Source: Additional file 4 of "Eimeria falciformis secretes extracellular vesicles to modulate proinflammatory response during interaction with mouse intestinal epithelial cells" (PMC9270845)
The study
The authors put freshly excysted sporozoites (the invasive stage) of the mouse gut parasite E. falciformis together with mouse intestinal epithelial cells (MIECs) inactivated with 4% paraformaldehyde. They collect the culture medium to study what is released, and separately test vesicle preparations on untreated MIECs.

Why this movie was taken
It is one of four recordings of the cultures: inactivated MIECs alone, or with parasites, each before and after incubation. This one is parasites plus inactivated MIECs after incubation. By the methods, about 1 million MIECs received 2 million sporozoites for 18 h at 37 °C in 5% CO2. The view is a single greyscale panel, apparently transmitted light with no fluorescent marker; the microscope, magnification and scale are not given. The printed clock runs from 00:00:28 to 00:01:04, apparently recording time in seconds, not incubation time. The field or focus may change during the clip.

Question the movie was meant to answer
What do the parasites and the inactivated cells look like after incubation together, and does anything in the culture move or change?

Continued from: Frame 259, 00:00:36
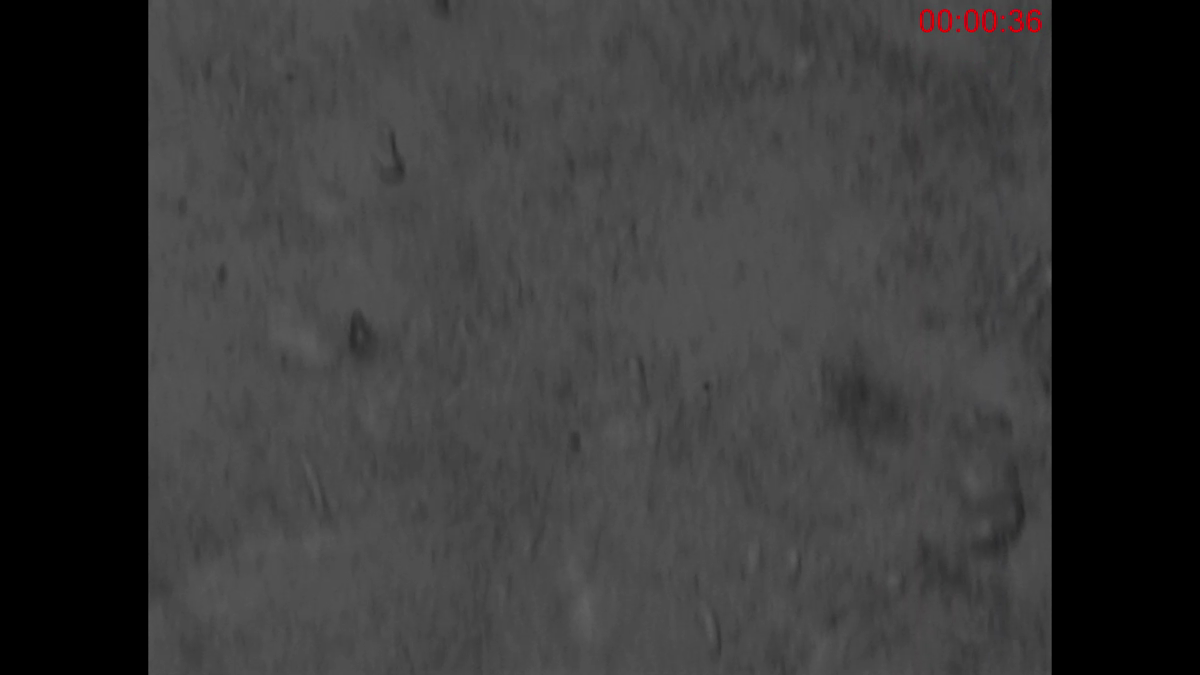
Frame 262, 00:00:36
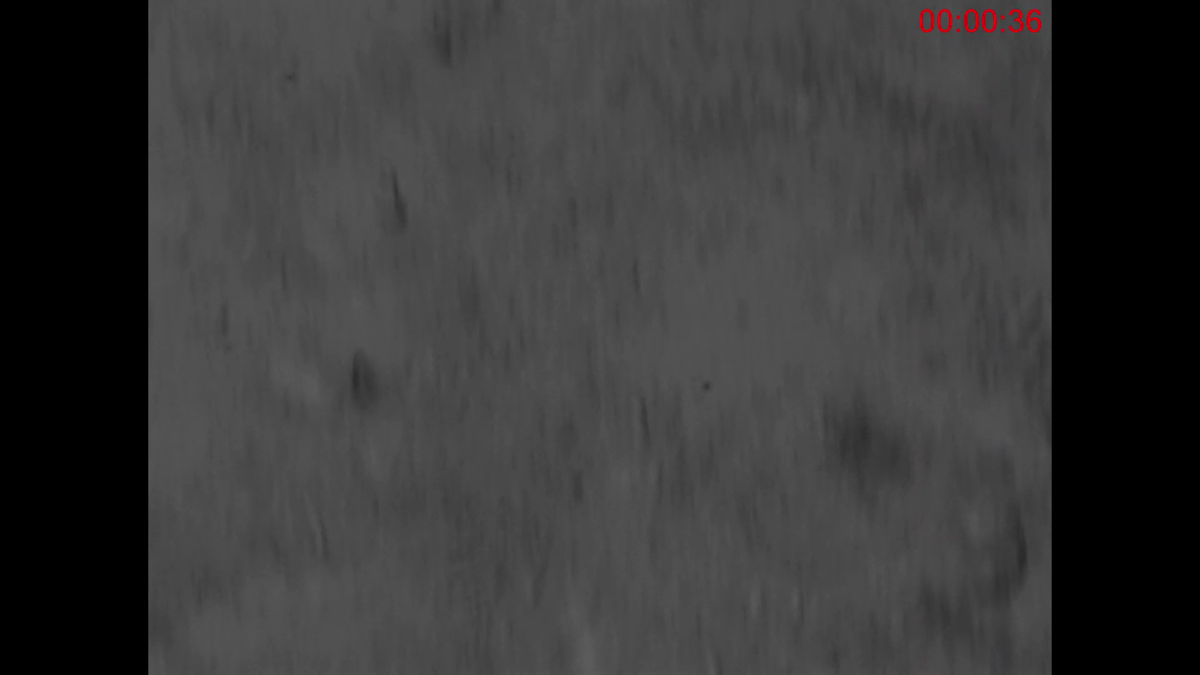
The parasites and fixed cells again show no movement of their own; the whole culture is carried along as one sheet. The steep, long rod, the two short bodies near the lobed mass (the bright-ended one included), the thick-rimmed oval and the mass all travel about the same distance and keep their spacing. The long rod keeps its slope, so I see no sign of its earlier swing continuing, though less than a second of smeared travel could hide a slow one.

The mass seems to lose its lower and upper rim while its side edge persists. Boundaries lying across the travel are blurred away, so this is not a fixed cell breaking open. The oval's pale centre fills in for the same reason. The diffuse body keeps pace, still fitting a clump resting on the layer.

The dark dot between the long rods and the diffuse body stays put, so it is an optical mark and no reference for parasite movement. Viability still rests on the earlier pause.

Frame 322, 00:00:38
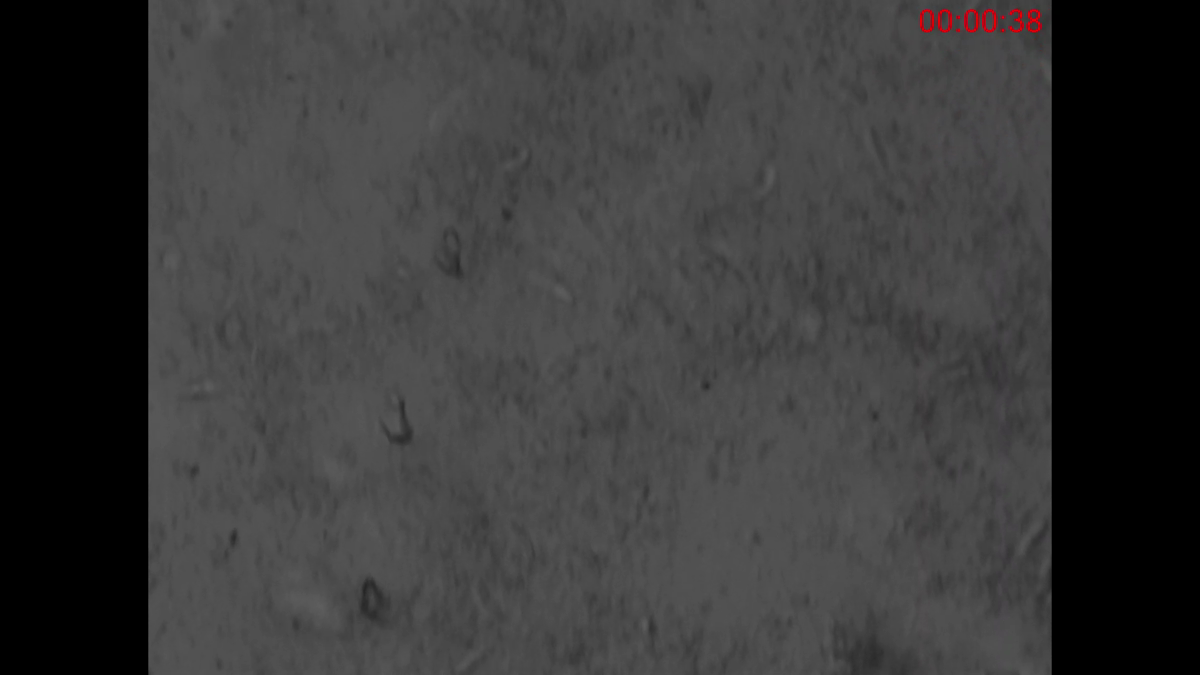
At least one sporozoite-like body changes shape by itself while the culture is carried one way, jerks back, pauses for well under a second and moves off again. A long crescent beside a thick-rimmed, pointed oval keeps its bow during the pause, then unbends to nearly straight in under a second, while its outline shortens and shifts slightly toward the oval. A second crescent farther off is carried through the same travel with its bow intact, so smearing alone does not explain the change. The cell is either flexing or rolling about its long axis; in other apicomplexans both can accompany gliding.

Most others stay put: the steep long rod and the slanted rods follow with nearly constant spacing and no clear swing. Loose bodies should be most likely to rock when the motion reverses, and these do not, which modestly favours motor-driven turning over passive rocking for the earlier pause.

About a dozen slender bodies resolve, several crescent-shaped like sporozoites, still scattered rather than gathered on host cells. I had the diffuse body as wholly above focus; one margin now sharpens into small, box-like units. It is probably a clump of fixed cells or debris anchored to the layer, with the rest rising out of focus.

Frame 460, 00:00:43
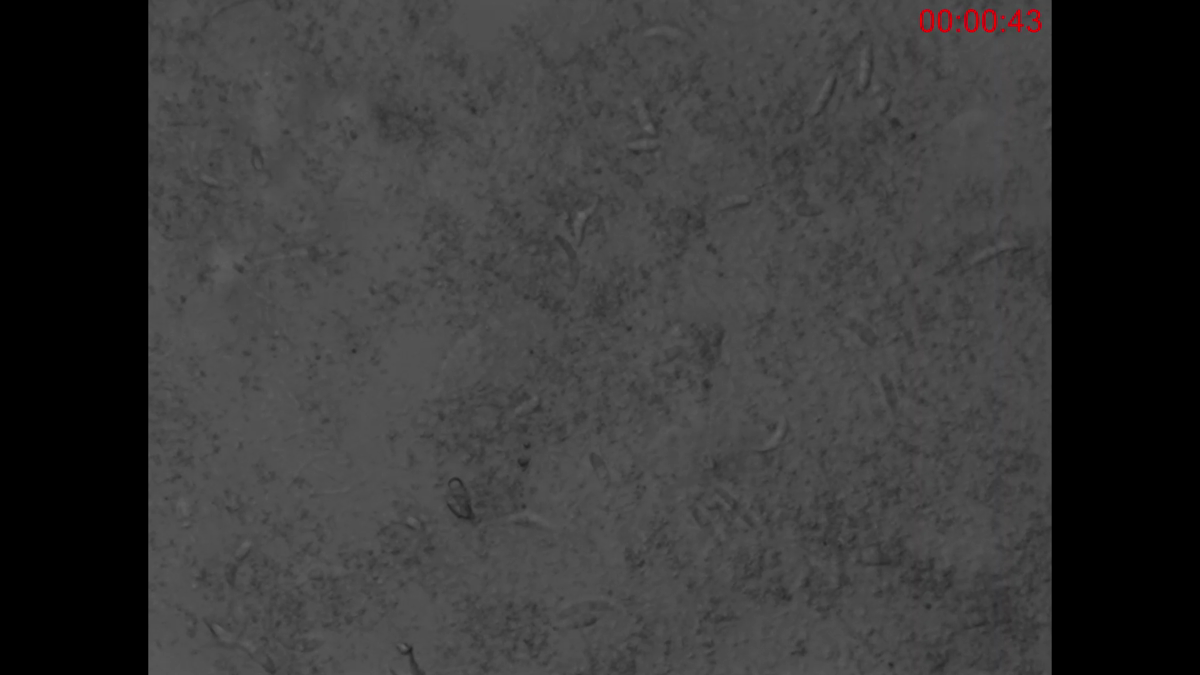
At least one likely sporozoite probably glides here. The crescent that had unbent beside the thick-rimmed oval keeps its distance during a pause of about a second and arches the opposite way. Over the next three seconds or so it advances nearly half a body length toward the oval, its arch flattening and then peaking in the middle, until a thin, faint profile spans the gap between its near end and the oval's tip. That profile could be the cell's tapered end or a strand it touches. A crescent farther off keeps its place and shape, so stage travel alone cannot explain the approach. If the body is of typical sporozoite length, its speed is roughly a micrometre per second, within the range known for gliding *Plasmodium* sporozoites (PMC12884444). This adds translation to the turning seen earlier, although part of the approach falls in blurred travel and a pivot is possible.

The oval is pointed at one end and nearly sporozoite-sized, so it may be an empty sporocyst rather than a host cell. The approach is therefore not evidence of invasion. Most other slender bodies remain still, so motility after 18 h is probably uneven across the population.

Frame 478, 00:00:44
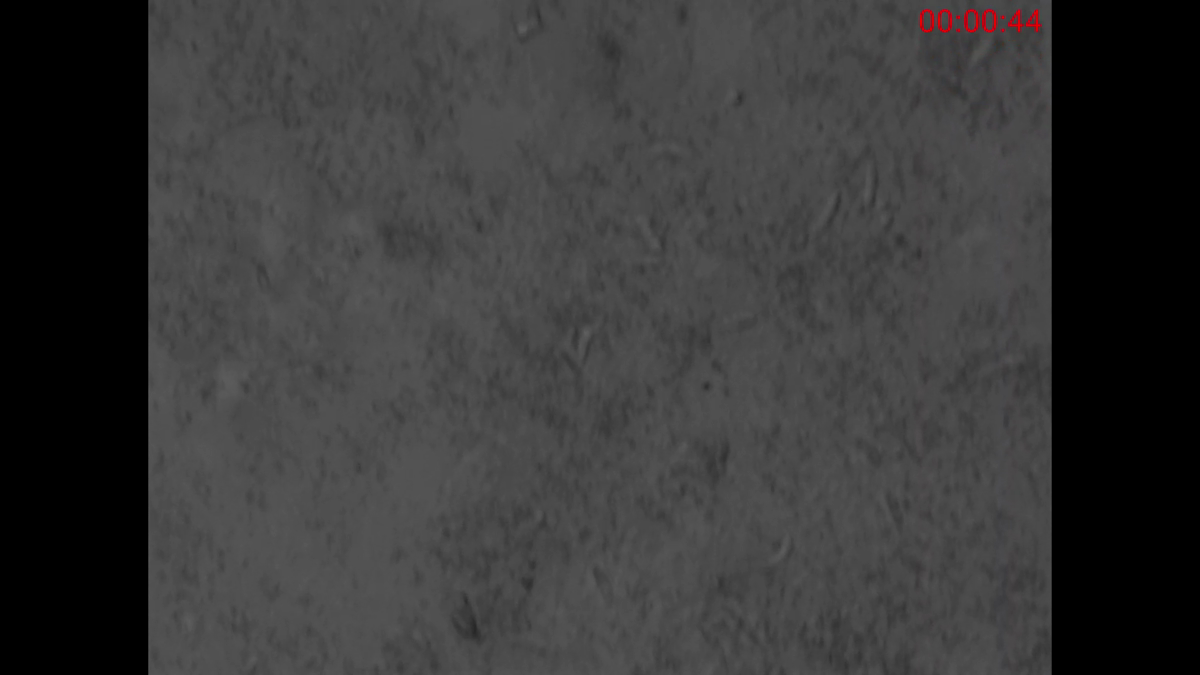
The parasites again show no movement of their own; the settled layer is carried past the lens as one sheet. The two side-by-side rods, the crescent, the V-shaped group of slender bodies and the pointed oval all travel nearly the same distance and keep their spacing. The likely glider beside the oval comes no closer while it can still be seen, so its approach may have paused or been a brief pivot, though under a second is too short to tell. It then fades because it lies across the travel and smears out, not because it enters anything.

The V-shaped group keeps its angle and stays together through the displacement, so its members are probably stuck to one another or to the same patch. They could be sporozoites touching at their ends, or ones that settled together by chance; each *Eimeria* sporocyst holds two sporozoites, but these frames cannot show a shared origin.

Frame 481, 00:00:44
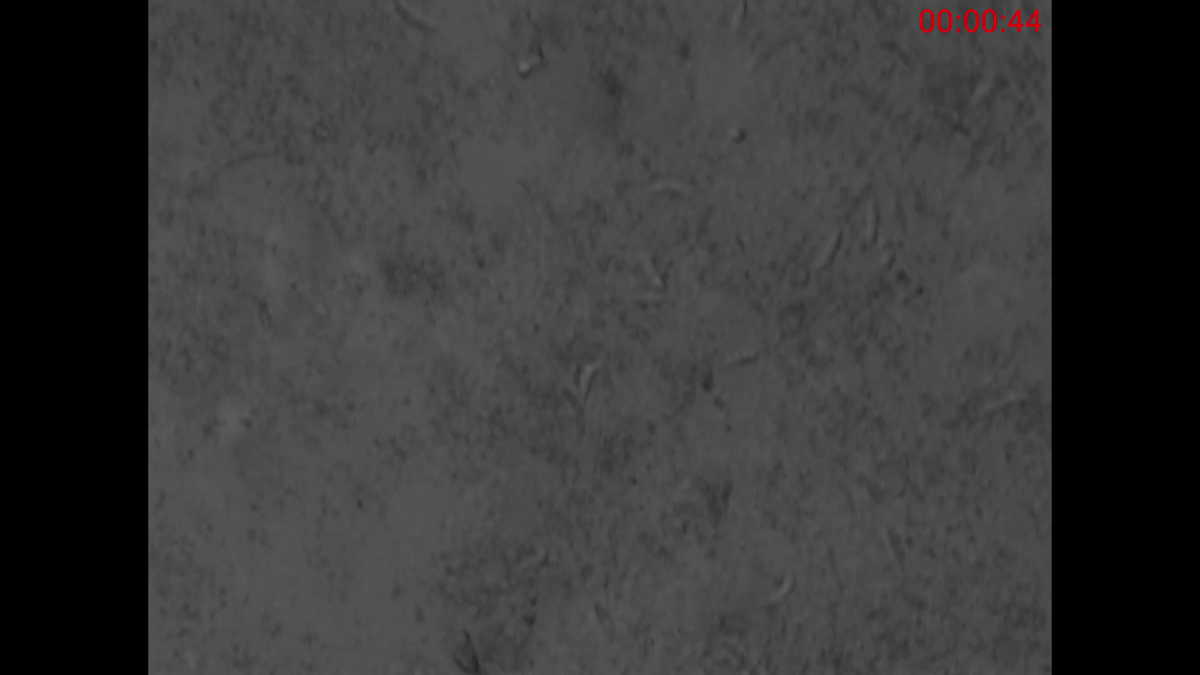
The likely sporozoites do nothing detectable of their own as the culture slows almost to a stop. The side-by-side rods, the crescent, the V-shaped group and the bright-ended body near the field's edge are all carried nearly the same distance. Several slender bodies lying across the travel now sharpen, among them a nearly level rod, a low arch and a thin rod at the lower end of a slanted one. Their return as the smear fades supports my reading that such bodies vanish through blurring, not by entering cells.

The V-shaped group now looks like two or three slender bodies converging at one end. With the slanted rod and its neighbour, that makes two places where ends meet or nearly meet. Sporozoites may be sticking to each other, perhaps through adhesins released at the apical end, but chance overlap in a settled layer would look the same. I can't confidently follow the likely glider here, and the interval is under a second, so its motility is neither confirmed nor weakened.

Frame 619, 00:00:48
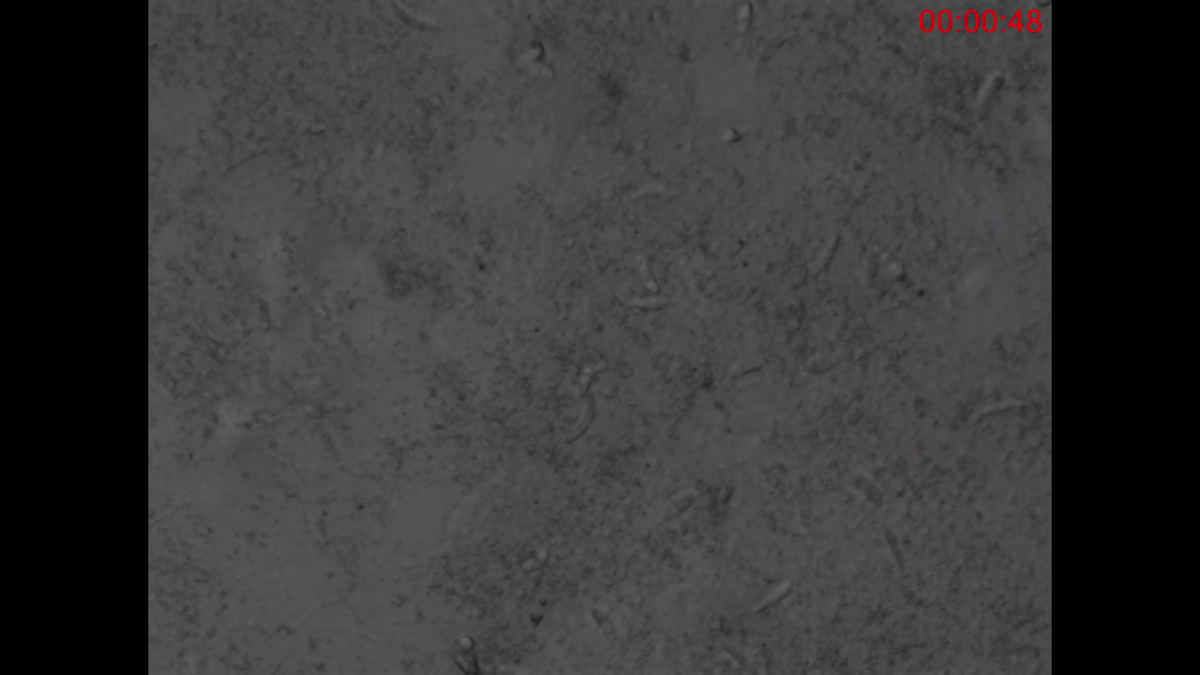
Several likely sporozoites move on their own during about four seconds with the culture nearly still, strengthening the case that some are alive after 18 h. The V-shaped group holds for the first two seconds or so; then its lower member swings, its upper end closing onto the lower end of its bright partner while its bow reverses, leaving a sinuous pair joined end to end. They may be adhering there or simply overlapping. The crescent farther down the field straightens into a longer rod over about two to three seconds, and the bright-ended body near the field's edge reorients, its bright part moving to the opposite side.

One of the two side-by-side rods shortens and fades over about two to three seconds while its neighbour stays distinct. A dim, shorter spindle appears at its lower end and slides onward, beside a small body that becomes rounder and brighter. With the layer steady, smearing cannot explain this; the rod has probably slid along its own axis while tipping out of focus.

The granule patches keep their place, and the movements differ in timing and direction, which fits independent actin-myosin motors pulling on partial attachments better than a shared current. None clearly enters a cell.

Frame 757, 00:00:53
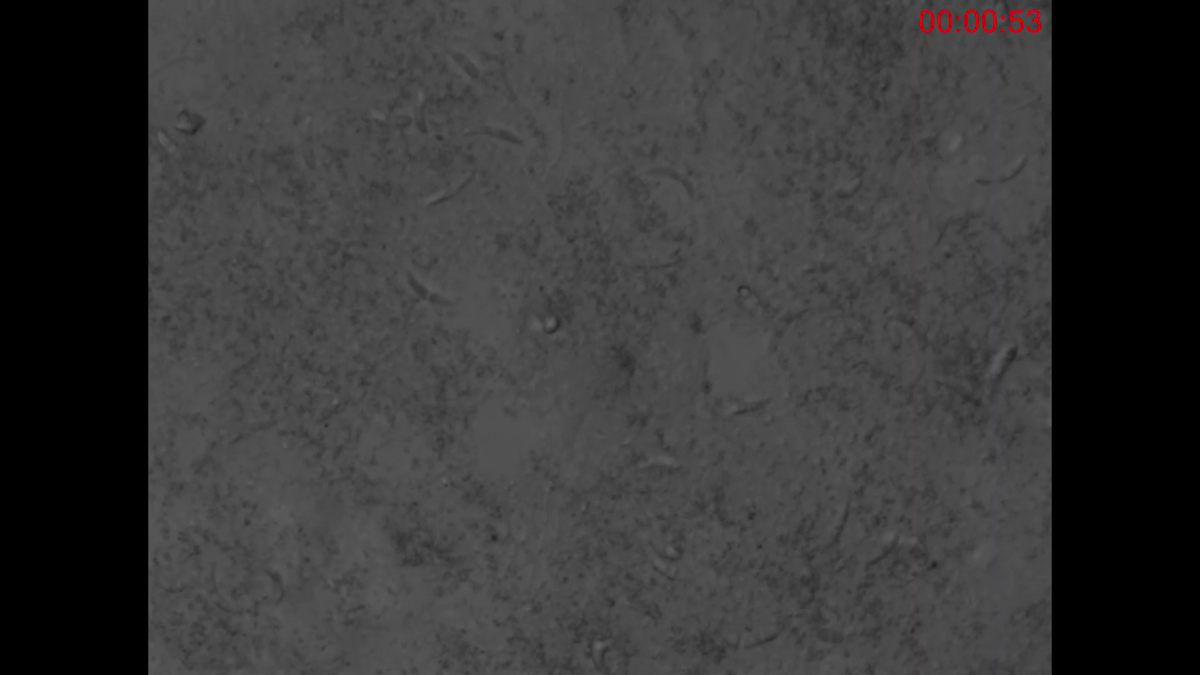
Several likely sporozoites keep reorienting, first while the culture is nearly still, then as it is carried past the lens. Against the bare patches and the dark granule clumps, which keep their spacing, two compact bright bodies open out into slender rods, while a bright-ended body with a tail closes into a small, thick-rimmed sphere. The level rod in the middle of the culture also becomes slanted, beside a second short body.

Opposite changes within about five seconds fit elongated cells tipping between end-on and side-on, probably pivoting on one attached end as the motor pulls. My suggestion that a bright, rounded end might mark degeneration now looks weaker, at least for those that opened out.

The thick slanted rod, a crescent and a low arch hardly change, so activity remains uneven. The sinuous pair stays together until it nears the field's edge. Travel blur hides part of the timing, and no parasite visibly enters a cell.

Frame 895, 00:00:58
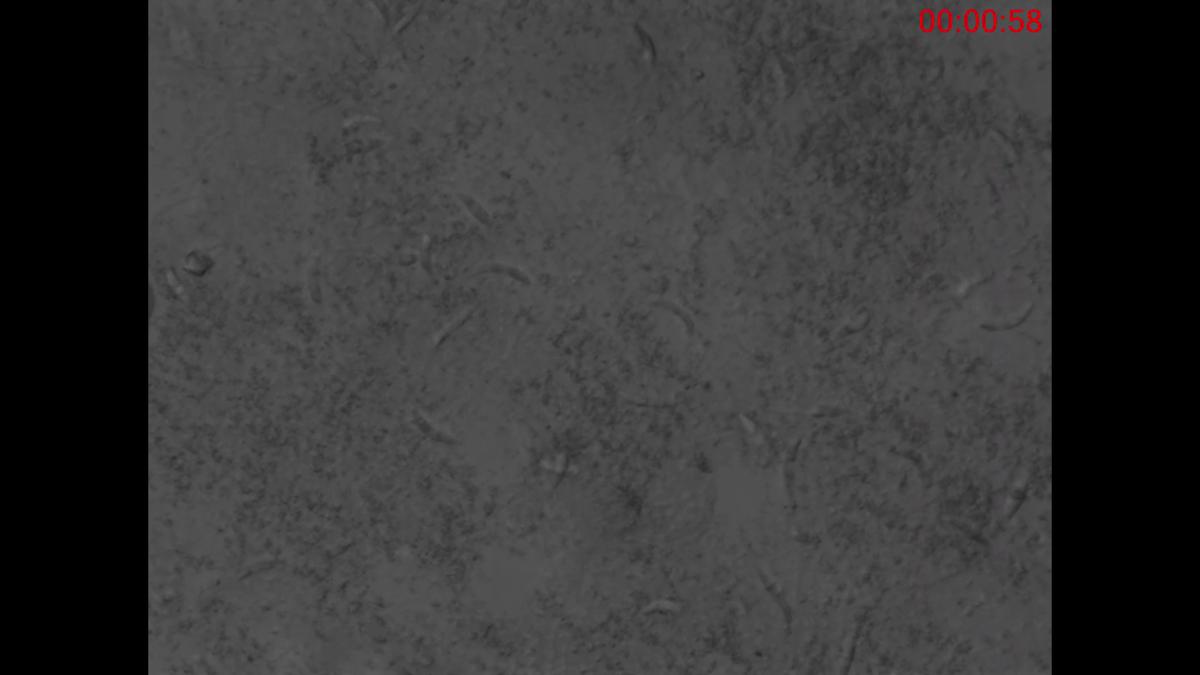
Several likely sporozoites are actively moving after 18 h, and one gives the clearest glide so far. Once the stage stops, the bare patches hold their outlines, but the rod below a bare patch lies still for about a second, then curves and swings from nearly level to steep over about two seconds. Its leading end advances about one body length and its trailing end follows by more than half, so a short glide along an arc fits better than a pivot. Circular gliding is known in *Toxoplasma*, where it is thought to be powered by actin flowing beneath the membrane (PMC11631758).

The small thick-rimmed sphere beside another bare patch opens within about a second into a broader, two-lobed body and stays so. This supports the cell having been tipped end-on or curled up over degeneration. A round pale body near a crescent also becomes elongated, and a thin arc bordering the glider's patch resolves into a steep rod, perhaps by straightening or coming into focus.

The thick slanted rod, which I called nearly unchanged, now narrows and darkens, probably by rolling or tilting. Other crescents stay put, and no entry into a cell is visible.

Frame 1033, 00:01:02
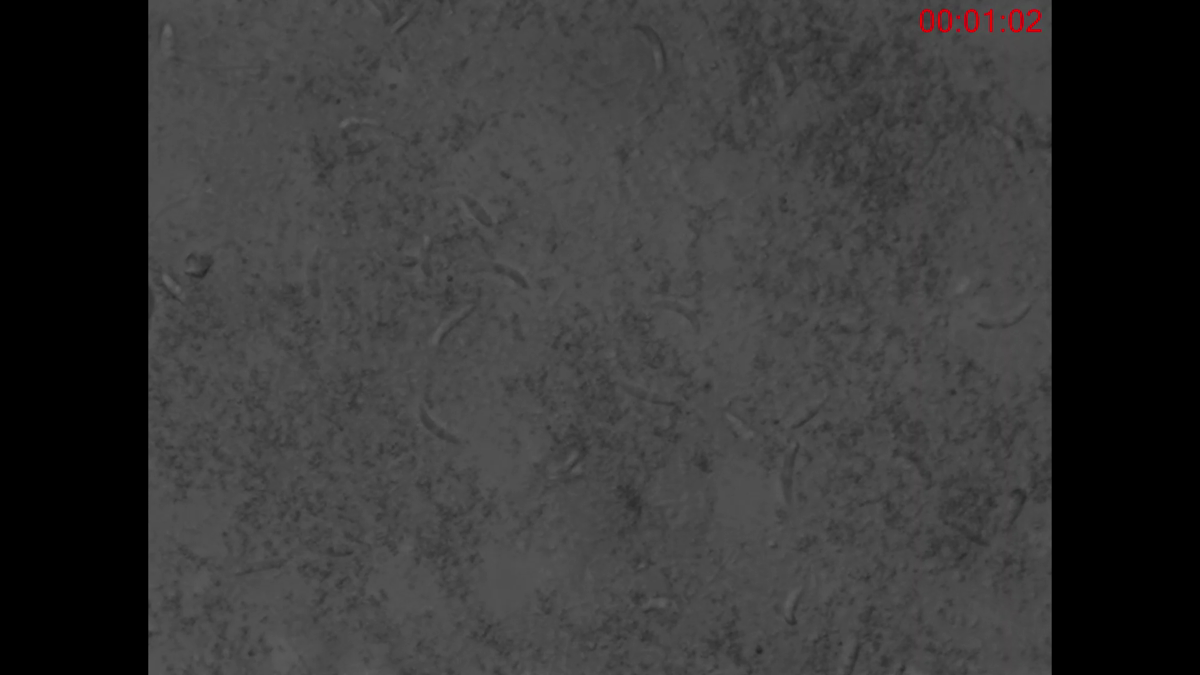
Several likely sporozoites keep turning and bending while the bare patches hold still. The rod below the bare patch carries on from its earlier arc: within about a second and a half it swings through vertical to the opposite slant as its leading end comes to rest, then shortens and stays nearly in place. Continued rotation, then a stop, fits a short circular glide ending in a pivot, powered by the actin-myosin motor; the shortening suggests the cell tipped partly toward end-on.

A second rod beside the steep one tilts more gradually, from nearly level to oblique over two to three seconds, shifting sideways as it does. The former sphere, two-lobed until now, opens fully into a rod within about two seconds, completing its change from end-on or curled to side-on. A straight slanted body ends up gently bent, so some movement may be flexing.

These different rhythms argue against a shared current. Several crescents hardly move, though some fade, perhaps through slight refocusing. No parasite visibly enters a cell, and released material cannot be identified here.

